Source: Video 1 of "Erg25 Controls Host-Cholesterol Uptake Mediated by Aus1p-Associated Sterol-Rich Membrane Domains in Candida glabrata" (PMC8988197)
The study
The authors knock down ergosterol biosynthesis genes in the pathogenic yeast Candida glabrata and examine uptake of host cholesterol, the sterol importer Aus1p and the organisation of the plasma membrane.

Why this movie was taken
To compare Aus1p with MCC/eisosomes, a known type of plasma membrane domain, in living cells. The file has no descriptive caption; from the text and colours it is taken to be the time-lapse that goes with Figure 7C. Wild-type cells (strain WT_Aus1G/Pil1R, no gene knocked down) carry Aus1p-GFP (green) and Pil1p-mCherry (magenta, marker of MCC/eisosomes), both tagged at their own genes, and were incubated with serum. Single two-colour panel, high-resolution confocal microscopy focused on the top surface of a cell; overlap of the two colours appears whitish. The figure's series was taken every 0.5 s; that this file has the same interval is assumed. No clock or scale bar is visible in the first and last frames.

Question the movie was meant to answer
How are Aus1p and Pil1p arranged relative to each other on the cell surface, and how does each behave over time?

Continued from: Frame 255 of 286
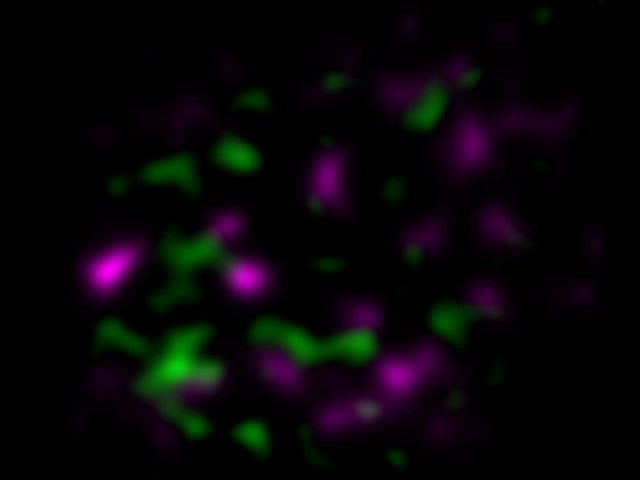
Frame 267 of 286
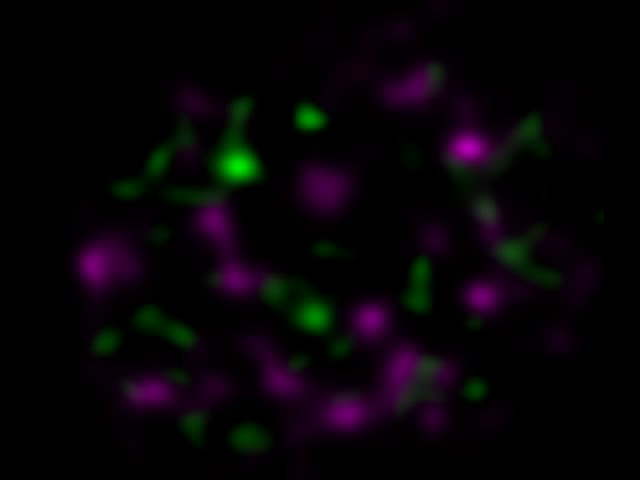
Aus1p has reorganised in another single step, and Pil1p's return at the lower left supports signal fluctuation there rather than eisosome disassembly. The dense branched Aus1p domain has given way to small patches, leaving a clear Pil1p spot close to where it had nearly vanished, with Aus1p only at its margins. Aus1p's total signal has dropped by about a third, to roughly a seventh of its first value, while Pil1p has dimmed only slightly; at so weak a signal, the shapes of individual patches deserve less trust.

The Aus1p bridge between the small and bright inner eisosomes has gone. Aus1p now lies mainly on the bright one's opposite side, while a faint Pil1p signal links the two, probably blur rather than fusion. At the lower right, Aus1p again overlaps Pil1p between neighbouring lobes, so this site is revisited after clearing.

One modest upper-left Aus1p patch has become the brightest domain in nearly the same place, so local enrichment there, which I had begun to doubt, remains plausible. Aus1p strands also now run past the right-hand eisosomes. Pil1p has dimmed at the left edge and brightened at the upper right without clear displacement, again consistent with focus or noise around anchored furrows.

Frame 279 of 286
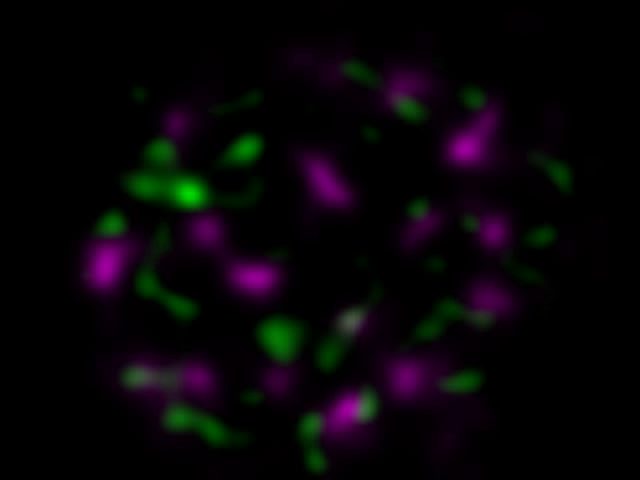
Aus1p has reorganised in another single step around eisosomes that mostly keep their places. Its compact upper-left domain has given way to a dense cluster nearer the cell's edge, with a smaller patch left close to the old site. This supports persistent local enrichment there while individual clusters turn over.

The bright inner eisosome has lost its Aus1p neighbour and stands almost clear. The faint Pil1p bridge to the small inner one has nearly vanished, supporting blur rather than fusion. At the lower right, Aus1p has moved from between the lobes to one flank of a single clear Pil1p spot.

New overlaps have appeared instead at the lower inner eisosome, now dimmed, at the lower left and at one end of the lowest eisosome. The lower inner one had been clear of Aus1p in the previous image and had shown whitish overlap much earlier, so this furrow is revisited. Contact thus keeps changing sites, as expected if mobile Aus1p meets anchored furrows, though noise in so weak a signal could produce much of it and entry remains unresolved. The elongated central Pil1p and altered lobes still fit signal fluctuation better than eisosome remodelling.

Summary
Aus1p, an ABC transporter that helps import host sterol, shares the plasma membrane with Pil1p, whose scaffold in budding yeast holds eisosome furrows in place. At frame 1, Aus1p formed a partly connected network around compact Pil1p spots. The file holds 20 distinct images, most shown for 15 frames; at the assumed 0.5 s interval, its 19 changes span about 9.5 s. Eisosomes kept their arrangement throughout, apart from one small joint shift near frame 197, and Pil1p spots that dimmed recovered nearly in place, arguing against disassembly. Aus1p's fine pattern was redrawn at every change: successive images correlated at only about 0.2 for Aus1p, against about 0.8 for Pil1p. Overlap at the lower inner eisosome (frames 47–61) had faded by 75 and ended by 87. Aus1p's total signal fell by about 80%, with a third lost at the first change, and Pil1p's by about 45%. Bleaching probably contributes, but removal or focus change is possible. Sterol uptake itself was not visible.

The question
The movie answers partly. Aus1p and Pil1p occupy mostly separate, adjoining territories. On average Aus1p was about 45% weaker at eisosome centres than elsewhere on the surface, more than chance placement gave. Separation is not absolute: mixed signal appears at frames 61, 207 and 279, at changing sites, and brief entry into furrows cannot be excluded. Pil1p domains are stable. Aus1p's pattern is not, but the cause is unsettled. Aus1p images 0.5 s apart were barely more alike than images several seconds apart, so there was little gradual movement to follow. Other transporters in budding yeast diffuse only about 0.03 µm in that time [PMC5799302]. Either Aus1p moves unusually fast, or noise in a weak, processed signal makes much of the change. Individual clusters could not be tracked, so the movie gives no diffusion rate or contact lifetime. It shows one cell, and the interval is assumed.

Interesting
1. Beneath the changing detail, Aus1p kept an uneven coarse distribution: averages of the first and second halves of the series resemble each other. The upper-left membrane, about 23% of the surface, held 24–44% of Aus1p from frame 137 on, though only about 16% at frame 61. This could mean local delivery or a favourable lipid environment. Confidence is moderate that the pattern exists, low about its cause, because focus and membrane tilt could contribute. Photobleaching there and elsewhere, with bud-site or secretory markers, would test it.

2. Some membrane lacked both proteins, such as the area right of the upper central eisosome at frames 207 and 279. Other domains may occupy it, so furrows alone may not shape the Aus1p pattern. Confidence is moderate that the gaps exist, low about their cause, since processing may hide sparse Aus1p. Adding labelled Pma1p, and imaging Aus1p without Pil1p, would test this.

3. Aus1p returned to some eisosomes after clearing: the lower inner one (overlap at 61, almost clear at 87, mixed at 147, overlap at 279) and the lower right (227, clear at 255, 267). Aus1p was not concentrated around eisosome margins on average, which suggests chance more than attraction to rims. In budding yeast, steric exclusion keeps proteins with large cytoplasmic parts out of these domains [PMC5799302], and Aus1p's bulky cytoplasmic domains might act the same way. Confidence is low. Single-molecule tracking compared with randomised positions, plus super-resolution imaging, could test both.

